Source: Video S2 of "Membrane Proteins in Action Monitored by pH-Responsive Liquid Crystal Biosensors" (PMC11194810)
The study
The authors place purple membrane patches, two-dimensional crystals of the light-driven proton pump bacteriorhodopsin, on a thin liquid crystal film under buffer, and ask whether a pH-sensitive film can report the pump's activity. There are no living cells.

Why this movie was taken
It films a sensor with purple membranes under full-power microscope lamp light (2 mW/cm2). The film is UV-treated 5CB liquid crystal held in a copper TEM grid on silane-coated glass; the buffer is pH 6.4 (10-times diluted PBS, 150 mM KCl) with 5 µg/mL purple membranes. Single panel, transmission polarizing microscopy with crossed polarizers, no fluorescent marker. Brightness and colour report liquid crystal alignment and also vary with film thickness: this type of film is bright in low-pH buffer and dark in high-pH buffer, switching between about pH 7 and 7.7. Stated rate 2 frames per minute; no clock or scale bar.

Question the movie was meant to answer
Does the appearance of the film change under light when purple membranes are present, and if so where, how and when?

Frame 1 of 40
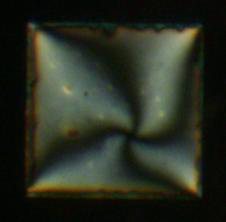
Bacteriorhodopsin is the engine here: in purple membrane its trimers pack into a two-dimensional crystal, and each light-excited retinal drives a cycle that releases a proton at the extracellular face and takes one up at the cytoplasmic face. An open patch encloses no compartment, so pumping could shift pH at the film only locally, probably if patches lie close against it and protons do not equilibrate too quickly. Patches with opposite faces toward the film would work against each other.

The sensor is the 5CB film. UV treatment probably creates acidic photoproducts that, once deprotonated, act like surfactants and stand the molecules upright, making the film dark. Starting at pH 6.4, below the switching range, it is best placed to reveal local proton depletion; further acidification might barely show.

The film is now in its low-pH state: bright sectors show molecules tilted or lying along the buffer interface. The four curved dark brushes meeting at an off-centre point are not switched regions; there the tilt direction follows a polarizer axis around a strength-one defect. Warmer interference tints along the grid walls suggest greater optical retardation, probably from thicker film. Small specks could be membrane aggregates or debris. One frame cannot show pumping.

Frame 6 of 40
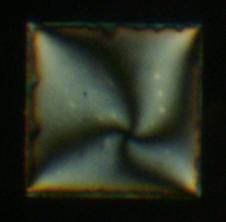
The film has not reported a pH rise during these first 2.5 minutes of light. The bright sectors, four brushes and central defect keep nearly the same form, so most 5CB at the buffer interface stays tilted or flat. The pumps may be cycling without net proton depletion at the film, or any local shift may still be below the switching range; the movie cannot separate these.

What changes is the particles. The dark aggregate-like body travels to the nearest grid wall, speeding up before it merges with the rim. A bright one above it heads the same way and is gone by the fourth frame, probably docked where the rim now shows a notch. Faster approach near the wall suggests capillary attraction to the curved film edge, or elastic forces from the liquid crystal, on bodies held at the interface. Other bright spots creep in different directions and one dark speck stays put, which argues against uniform flow. Whether these bodies contain purple membrane is unknown, and their motion is not evidence of pumping.

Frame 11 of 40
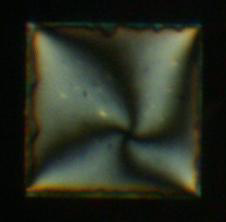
The film still mostly reports low pH after about five minutes of light: the four-brush texture and its defect hold and most sectors stay bright. A first small loss appears next to the defect, where brightness averaged all round the core is about 4 to 5% lower than at the start, while the film nearer the walls is unchanged. If it lasts, 5CB is beginning to tilt upward there, as local proton depletion by bacteriorhodopsin would require; a single small drop cannot show that.

The bodies at or near the film keep rearranging. Of two bright spots beside the defect, the inner one drifts outward to the nearly stationary other, and they become one brighter spot within a single half-minute step. Pairing through elastic distortion of the liquid crystal or capillary attraction is probable. The spots flanking the defect on opposite sides drift outward, which fits attraction to the rim or a radial flow better than uniform flow; some fade near a dark brush, where extinction could hide them.

Faint dark specks now show, notably below the defect. They could be settling membrane aggregates or tiny spots of upright alignment. The older dark speck stays pinned.

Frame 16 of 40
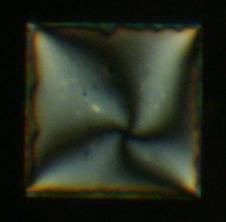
The film has begun to dim around the defect. After 7.5 minutes of light, brightness averaged all round the core is down about 10%, about 6% halfway to the walls and only about 2% in the corners, so a weaker lamp alone cannot explain it. A pure in-plane turn of the 5CB would trade brightness between brushes and sectors without lowering this average. Retardation is probably falling, either because molecules tilt upward at the buffer interface or because the film thins. Upward tilt is the direction expected if bacteriorhodopsin depletes protons there, but nothing here identifies the cause, and the four-brush texture is intact, so any switch is only partial.

The bodies at or near the film continue to clear outward. The outlying bright spots on opposite sides of the defect fade or vanish, so docking, sinking or extinction cannot be told apart. The merged spot creeps away from the defect toward the pinned dark speck and nearly pauses in the last half-minute.

The faint dark speck below the defect is no longer where it was, and a blurred one now lies farther out beside a brush. If they are the same body, drifting material is likelier than a fixed switched spot.

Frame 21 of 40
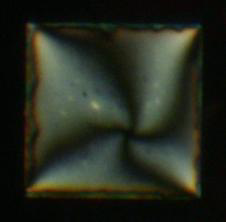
The film is darkening progressively from its centre. After about ten minutes of light the region next to the defect has lost roughly a fifth of its starting brightness, the film halfway to the walls about a tenth, and the corners under 4%. The loss has built up almost steadily since about minute four. Because it lowers the average all round the defect, a turn in tilt direction alone cannot produce it; 5CB standing up gradually would, and so would thinning of the film. The four brushes persist, so most of the interface is still tilted or flat. The centre may respond most visibly because it is thinnest and farthest from the walls. A local pH rise from bacteriorhodopsin fits, but so would membrane lipids adsorbing like surfactants, or an effect of light on the film itself.

The merged bright spot has almost stopped, short of the pinned dark speck. Elastic and capillary forces may balance there, or the body may be stuck to the film.

Faint bright spots now show in the sectors on both sides of the defect. They are probably material newly reaching the film and distorting the liquid crystal, possibly purple membrane aggregates. The blurred dark body beside the lower brush fades, more like drifting or sinking material than a spreading upright domain.

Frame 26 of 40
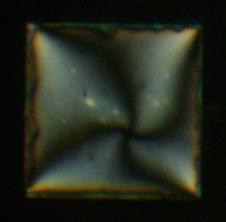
The darkening deepens and spreads outward. After about 12.5 minutes of light, the film next to the defect has lost roughly a quarter to a third of its starting brightness and the film halfway to the walls about 15%, while the corners have lost about 4%. The steady pace suggests that the 5CB is giving up retardation gradually, through rising tilt or thinning, instead of snapping upright. That is the direction a pH rise would push it. The four brushes and their defect persist, so the interface is at most partly switched, and without a membrane-free film the loss cannot be credited to bacteriorhodopsin alone.

Material keeps gathering at the film. On either side of the defect a faint bright spot emerges and strengthens over several steps, while an older one fades. Gradual brightening fits a body settling in and distorting the liquid crystal more strongly, perhaps purple membrane aggregates. Outward movement on opposite sides fits rim attraction, or a radial flow of the interface, which earlier arguments against uniform flow did not exclude.

The merged spot, almost stopped before, creeps on toward the pinned dark speck, which now looks elongated toward it. That weakens sticking; a pull between the two and continued outward drift would both fit.

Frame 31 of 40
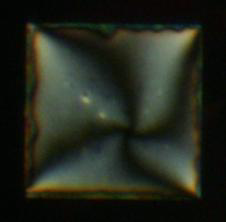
The film keeps darkening around the defect. After about 15 minutes of light, the area beside it has lost a third or more of its starting brightness, the film halfway to the walls about a fifth, and the corners about 6%. The loss still grows almost evenly with time and still fades toward the walls. If it is rising tilt, the interface is moving slowly toward upright, as a slow local pH rise would make it do; thinning of the central film would look similar. Four brushes remain, so 5CB is not fully upright over any large area.

The bodies at the film are aggregating as well. The spot nearest the defect drifts outward to a neighbour that stays almost in place, and the two become one brighter spot within a half-minute step after roughly two minutes of approach. This second pairing strengthens the case for short-range attraction through distorted liquid crystal or capillarity, although outward drift may bring the partners together.

The older merged spot is now beside the pinned dark speck, almost in contact, and the speck looks compact again. Across the defect, a bright spot moves outward and fades within about a minute, while faint ones remain. Whether any of this is purple membrane remains unknown.

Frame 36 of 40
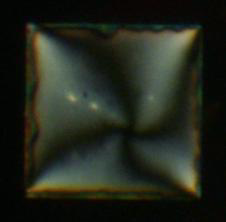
The film beside the defect has now lost about 40% of its starting brightness after 17.5 minutes of light; halfway to the walls the loss is nearly a quarter, and in the corners about 6%. The dark zone grows as a graded fall in retardation centred near the defect, not as sharp dark patches under the bright bodies. That fits a slow, partial rise of 5CB tilt across the central interface, which pooled proton depletion by many patches could cause if buffer did not cancel it. Film thinning, adsorbed lipid and a direct light effect remain alternatives. The brushes persist, so the switch is incomplete.

The bodies at the film keep moving outward. The older merged spot passes the pinned dark speck without joining it, then speeds up over the last minute. Its slow approach was therefore probably drift past a fixed body, perhaps one attached to the glass. The newer merged spot follows outward without catching it, so proximity alone does not guarantee pairing. Across the defect, a faint spot also moves outward and brightens. Together these motions favour attraction to the rim or a radial interfacial flow, and do not measure pumping.

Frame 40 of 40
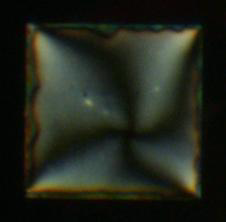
After about 19.5 minutes of light the film is partly dark at its centre. Immediately around the defect about half the starting brightness is gone, halfway to the walls about a quarter, and in the corners only about 6%. The inner brushes have straightened by about 15 degrees since the start, mostly after minute 15, so the 5CB also turns in the plane near the core; that turn alone cannot lower the average. Together the changes fit molecules tilting further upright while a twist relaxes. The response has the direction expected if bacteriorhodopsin takes protons from the interface, but it is incomplete: the brushes and brighter outer sectors remain. Film thinning, adsorbed membrane lipid or a light effect on 5CB could contribute.

The older merged body speeds up as it moves outward, then vanishes in the last half-minute before it is seen to touch the rim. Acceleration favours attraction to the wall over steady flow, but docking, sinking and extinction remain possible. The newer merged body follows almost the same path up to the pinned dark speck, with a faint spot behind it, nearer the defect. Repeated use of this path suggests that film curvature or 5CB alignment guides material that may include purple membrane.

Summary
Bacteriorhodopsin uses light to move protons across purple membrane, but open patches enclose no compartment, so only local pH differences could reach the film. UV treatment of 5CB is known to form an amphiphilic carboxylic acid that, once deprotonated, stands the molecules upright and darkens the film [PMC8877457]. Over 19.5 minutes of light the film goes part of the way. Brightness is steady for about three to four minutes, then falls almost linearly. By the end about half is gone immediately around the defect, about a quarter halfway to the walls and about 6% in the corners. The brushes and outer sectors persist, so the switch is incomplete. The inner brushes also straighten by about 15 degrees, mostly after minute 15.

Particles of unknown composition move over this. A dark body reached the rim by 2.5 minutes; bright spots merged by 5 minutes and again by 15. The older merged body drifted past a pinned speck, accelerated outward and disappeared near the end. The newer one followed to that speck.

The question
Yes, the film's appearance changes under light: its centre darkens gradually from about minute four, most strongly around the defect and weakly at the walls. Frames 1, 11, 21, 31 and 40 show the sequence. Lamp drift explains at most the 6% seen in the corners, and rotation of the tilt direction would not lower brightness averaged round the defect. A fall in retardation is therefore the best reading, from 5CB tilting upward or from a thinner film. Upward tilt is what proton depletion at the interface would cause. The movie does not prove that bacteriorhodopsin is responsible: it has no dark period, membrane-free film or pH calibration alongside, and adsorbed lipid or direct light effects could act too. In two companion recordings with membranes, the centre also changes interference tint gradually, about twice as fast under the stronger lamp. That supports light dependence, although tint is not linear in tilt and the runs were consecutive.

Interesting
First, the loss is graded and centred near the defect instead of appearing as dark patches under each body. The response may pool over the interface, or the thin centre may simply show it best. I am sure of the pattern, unsure of its cause. Mapping retardation and thickness, in light and dark and with and without membranes, would separate tilt from thinning.

Second, bright bodies repeatedly move outward along nearly the same path, the older one accelerating. Curvature-driven capillarity or elastic guidance is probable; radial flow remains possible. I am confident of the motion only. Tracking inert beads on flat and curved films would test this.

Third, spots appear, brighten and merge within half-minute steps, perhaps as membrane aggregates reach the film and distort 5CB. A companion recording that starts dark also gains bright spots that grow and merge, so such bodies are not peculiar to this film. Their identity is a guess. Fluorescently labelled purple membrane would identify them, and local pH dyes could show whether captured patches pump and which face meets the film.

